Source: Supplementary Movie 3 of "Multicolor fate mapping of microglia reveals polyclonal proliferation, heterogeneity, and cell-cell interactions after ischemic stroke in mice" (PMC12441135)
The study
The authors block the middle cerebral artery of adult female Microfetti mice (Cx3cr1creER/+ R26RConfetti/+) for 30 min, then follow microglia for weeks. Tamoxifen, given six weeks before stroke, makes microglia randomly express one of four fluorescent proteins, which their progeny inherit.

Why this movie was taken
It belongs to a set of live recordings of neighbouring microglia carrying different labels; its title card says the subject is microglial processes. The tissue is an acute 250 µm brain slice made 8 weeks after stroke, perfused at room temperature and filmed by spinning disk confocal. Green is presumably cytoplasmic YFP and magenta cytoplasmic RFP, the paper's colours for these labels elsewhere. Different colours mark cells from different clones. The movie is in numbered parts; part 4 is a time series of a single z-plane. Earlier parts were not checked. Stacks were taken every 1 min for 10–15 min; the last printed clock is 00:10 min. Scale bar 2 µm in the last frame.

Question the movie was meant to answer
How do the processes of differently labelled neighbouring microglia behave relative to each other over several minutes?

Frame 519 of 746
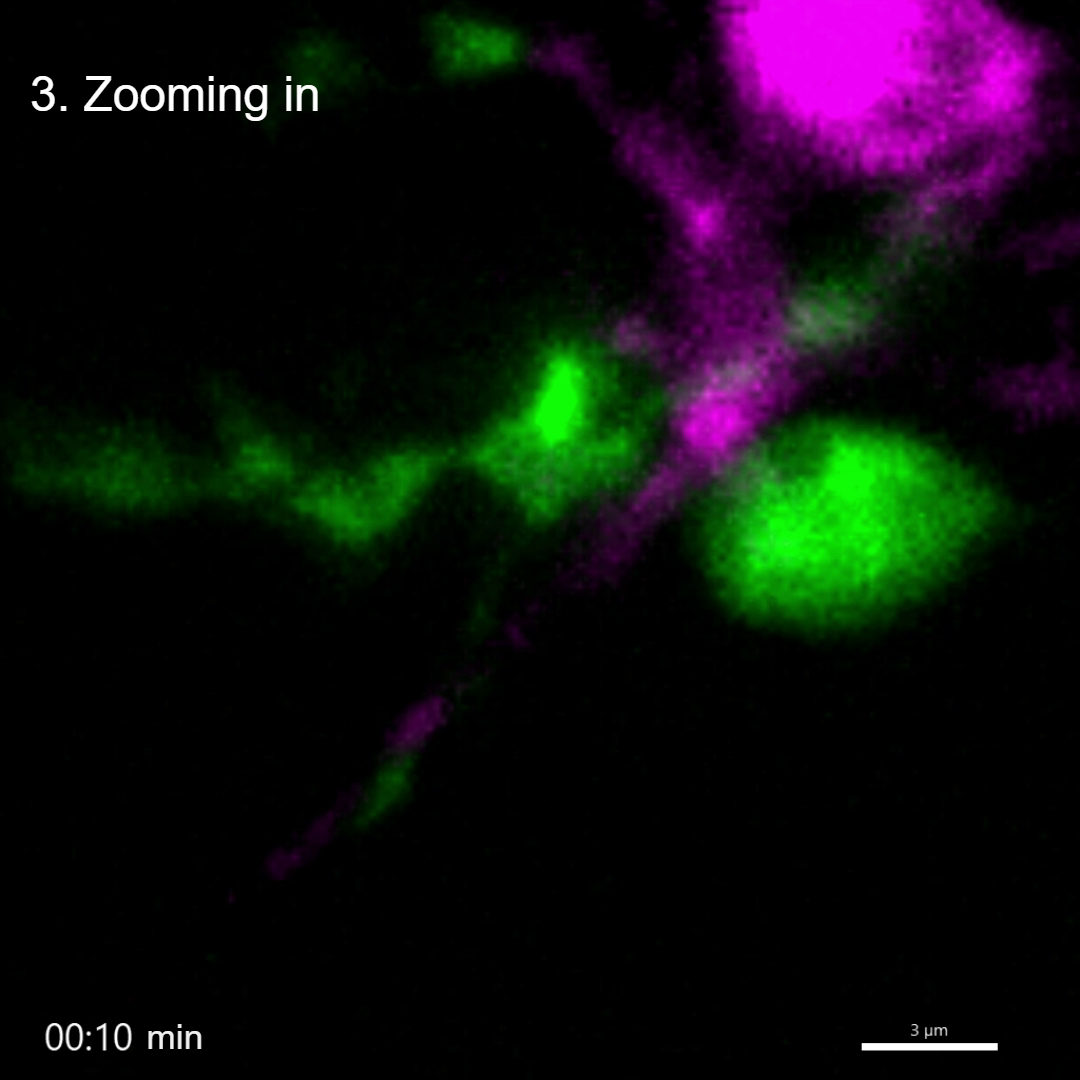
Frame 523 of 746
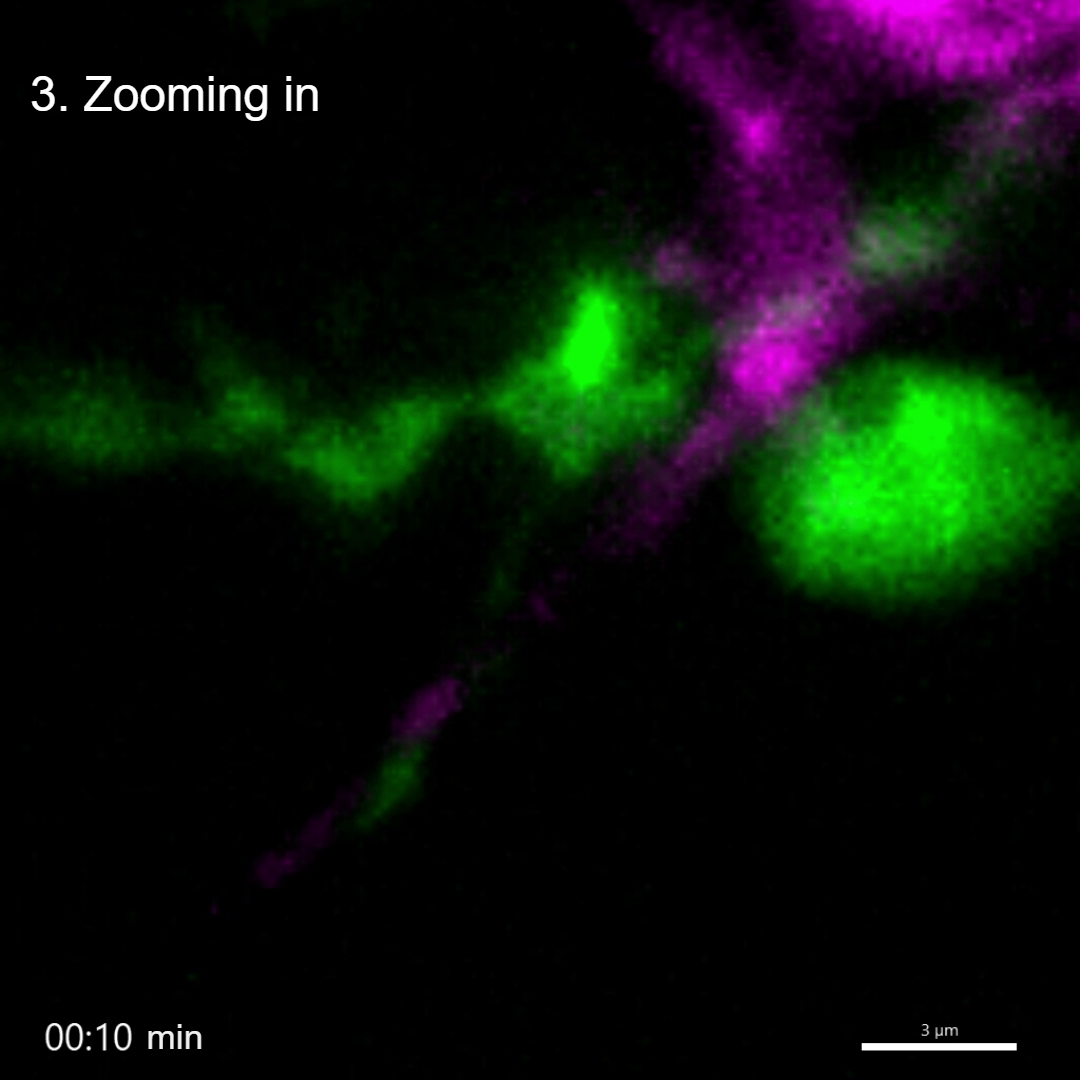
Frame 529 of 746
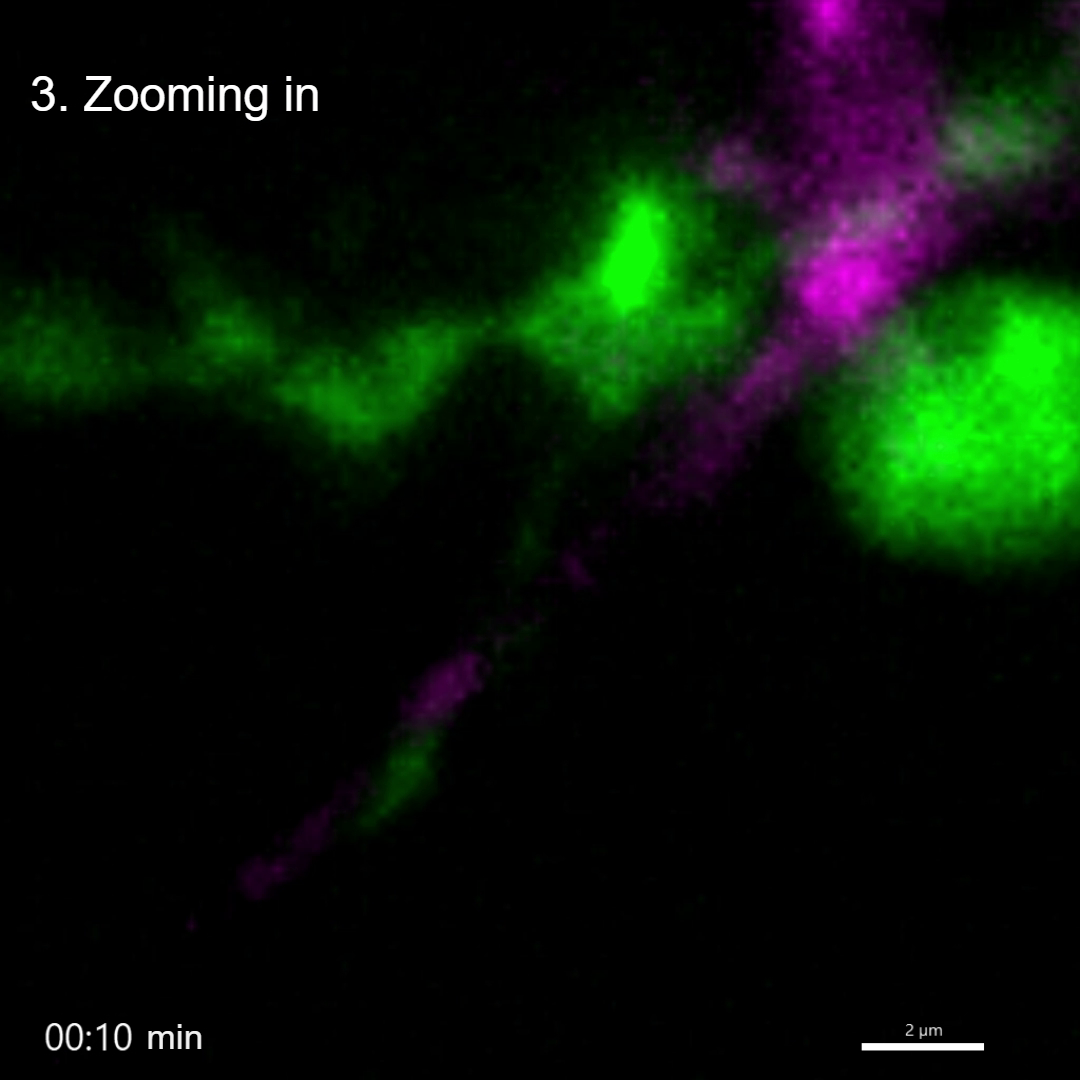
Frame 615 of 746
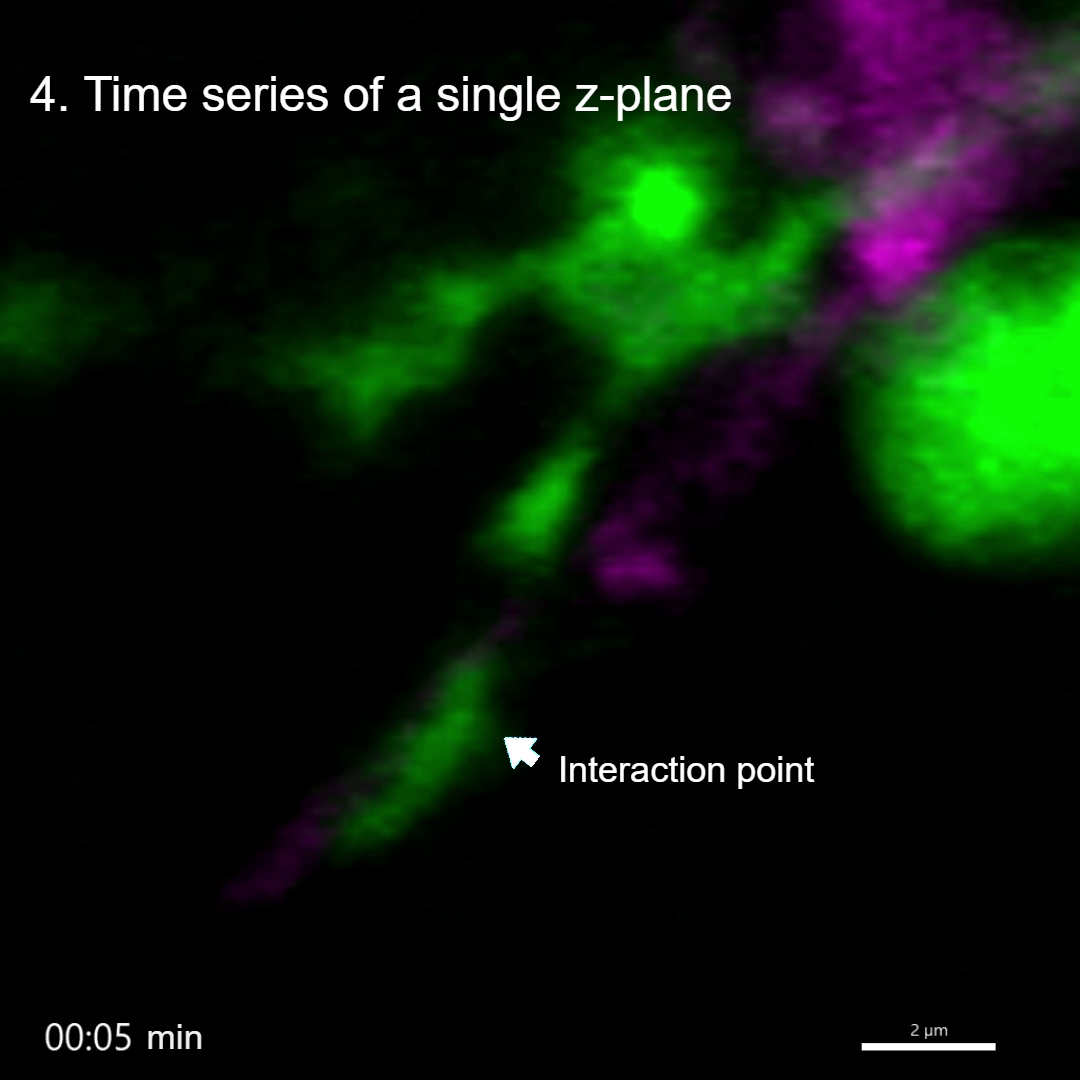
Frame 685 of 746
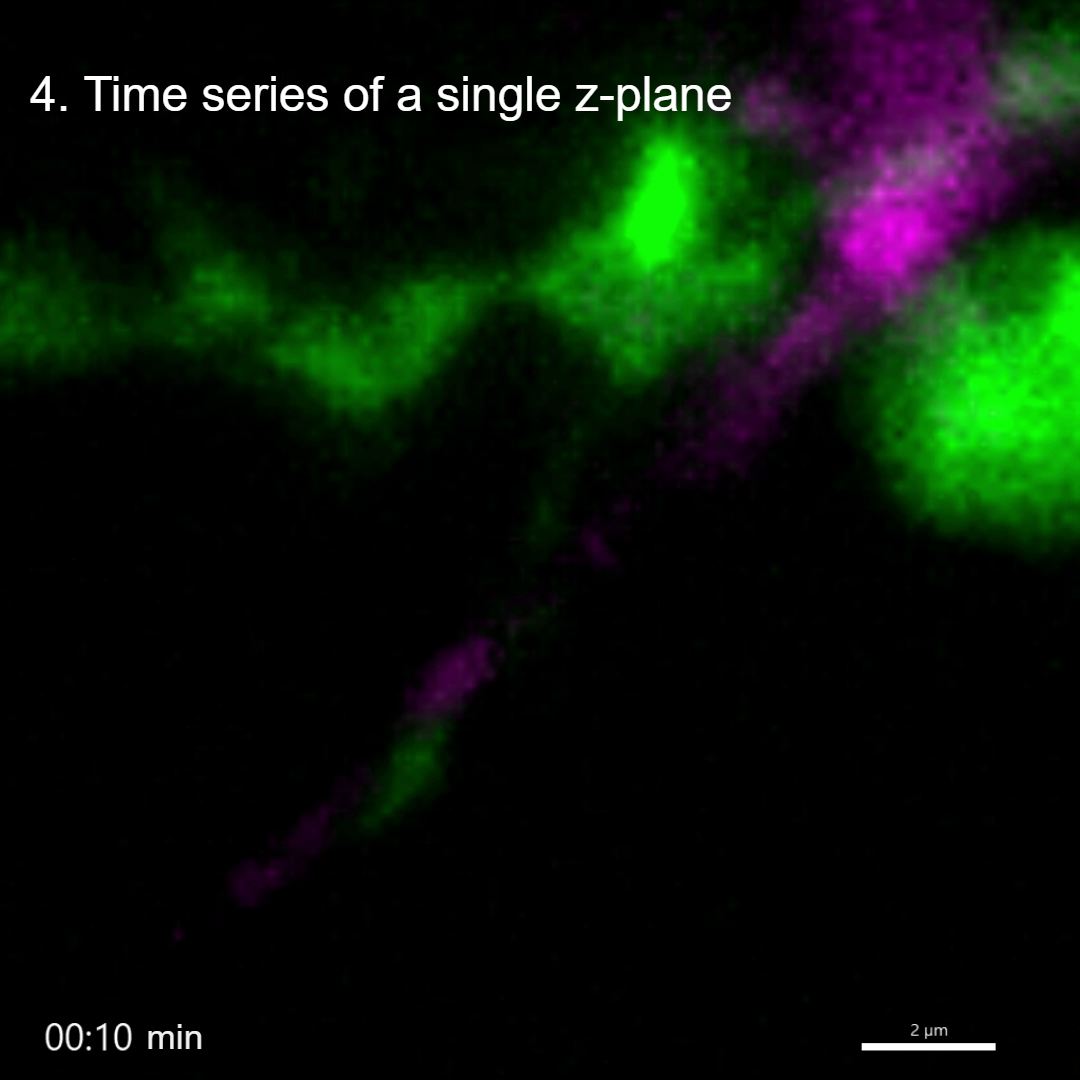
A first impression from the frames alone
The two clones' processes fill and thin in opposition along one shared path. Frames: at 0 min RFP is a continuous strand without YFP. At 2 min YFP fills the middle while RFP there is very weak. At 4-6 min YFP is strongest and RFP is mainly seen before and beyond it. At 7-8 min YFP shrinks to a side sliver while RFP is again continuous and strong. At 10 min both are thin and staggered. The RFP tip stays within about 1 µm throughout. Simple repulsion or stable adhesion would not predict this trade-off. Inference: both may share a confined track, such as an axon, a vessel wall or a narrow gap, so one swelling displaces or squeezes the other. Alternatively, each may stay attached while cytoplasm flows in and out. A small tilt that swaps which process lies in focus could mimic the trade-off, although RFP dimming and YFP gain and loss also appear in the flattened view.

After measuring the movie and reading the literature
Two microglial arms alternate; mutual squeezing is unproven
In one recorded contact in a mouse brain slice after stroke, a thin red microglial arm looks faint while a green arm from another cell slides along it and brightens again afterwards, but the red arm also fades where no green is present, so one arm pushing the other aside is not shown.

First, what is missing. The decisive test, depth-integrated intensity in every stack, cannot be run: the movie gives projections for all times but a z-scan only at 10 min. There is no marker for an axon, vessel or gap, and Supplementary Fig. 9a was unavailable. The evidence is 1 contact, one green visit and 11 time points.

The described sequence is largely there. In the middle of the shared path (4.5-7 µm) red falls from 15 to 3 grey levels while green rises from 0 to 41; red then climbs to 20 as green drops to 7. The anticorrelation is -0.85 in the plane and -0.78 in the projection; 1 and 2 of 21 shifted nulls are as negative. A local space-by-time test is negative in the plane (0 of 21 nulls as low) and weak in the projection (-0.18, 1 of 21). Of 87 remote red tiles, 7 reach -0.6 and none reaches the contact's value. Bleed-through and bleaching have the wrong sign, and green does not mask red.

Several measurements go against a simple trade-off. The distal stretch of the same red process changes 6.3-fold with almost no green, unrelated to green at the contact (r=0.01). In the 2.5-4.5 µm segment, red fades by 1 min before green is there, and again at 9-10 min beside unchanged green. The pooled path correlation lies within its null. One remote thin strand also anticorrelates (-0.59 for the whole box), although controlling for it leaves -0.78 and -0.64. An apparent one-minute lead of red did not hold up.

What is seen, then, is a green process that extends and slides 2-3 µm towards the red tip between 1 and 6 min, beside a red process that fluctuates partly on its own. Coincidence with independent red fluctuation is my leading account, at only about even odds; local coupling stays open. Cytoplasm flow, thinning and small z-motion of a tilted strand sampled at 0.9 µm are untested causes, and a clipped black level exaggerates the fading. Squeezing along a shared track is neither shown nor excluded.

The paper reports the sliding itself and no fluorescent-protein flow between cells. The opposition was not found in what could be read. The nearest other paper opened describes transient microglial connections that transfer alpha-synuclein. None of the four other movies offers a comparable pair of strands.

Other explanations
Rival 1, local coupling of the two processes by squeezing, displacement or a confined track: about 0.20. For: 4.5-7 µm anticorrelation, plane space-time test 0/21, remote tiles 0/87 as negative. Against: red fades without green distally and at 9-10 min, and by 1 min at 2.5-4.5 µm before green is there; projection space-time r only -0.18. Red lateral shift of 0.2-0.3 µm is comparable with drift (up to 16 px, 0.25 µm) and is as large at 9 min when green is weak. The track itself is untested: no axon, vessel or extracellular marker.

Rival 2, focus or tilt as the sole cause: about 0.15. For: the 10-min z-scan shows a tilted strand, z-step 0.9 µm, some remote red strands co-vary. Against: the projection shows the same mid-segment fade, and the stack brackets the distal and middle strand at 10 min. Only the 10-min stack could be scanned; depth-integrated intensity at other times could not be measured.

Rival 3, each process stays attached while cytoplasm flows within each, coordinated between cells: about 0.10. Fits fixed tips; one event cannot separate coordination from independent change.

Rival 4, bleed-through, bleaching or masking as main cause: about 0.05. YFP gives only about 6-7% in red, which would raise red; red recovers; projection pixels carry both channels up to 111-189 levels.

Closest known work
PMC12441135 (source, opened in passages): same event, reported as sliding. Left over: red fading at the contact, seen in 1 contact and causally untested.
PMC8527836 (opened in passages), the nearest other paper: microglia form membrane contacts and F-actin connections, pass alpha-synuclein, then disconnect and retract in vivo. Same: transient microglia-to-microglia process contact. Differs: cargo transfer, no reciprocal two-colour brightening and fading.
PMC13365027 (opened for matching passages only): ex vivo slice time-lapse of aged microglia mobility; nothing on reciprocal processes in those passages.
PMC7982483 and PMC6513965 (not opened; abstracts): microglial process motility, a lead only.
Six searches found no report of reciprocal thinning of neighbouring microglial processes, within open titles and abstracts.

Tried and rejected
Withdrawn after re-check: the claim that red leads green by 1 min (no gain over zero lag on the same points at 4.5-7 µm in the plane), and the claim that a remote strand refutes the contact effect (only 7/87 remote tiles reach r=-0.6). Tile signal ranges (49/87 at or above 5.9-fold, median 10) are inflated by structures moving in and out of small tiles and near-zero signal, so they were not used as evidence of fading; hand-drawn remote bands ranged only 1.4-2.9-fold.
Projection-to-plane registration correlated at only about 0.57, so the projection path is approximate; single-slice registration at 10 min reached 0.998. A first kymograph was contaminated by the arrow and redone. A projection-exceeds-plane check was invalid for these reasons. Lateral displacement was not separable from drift. Checks failed; a check gave no output. A straight magenta line, probably a detector artefact (inferred), dipped 7.4 to 3.3 and recovered, a hint of acquisition or rendering effects on faint red.

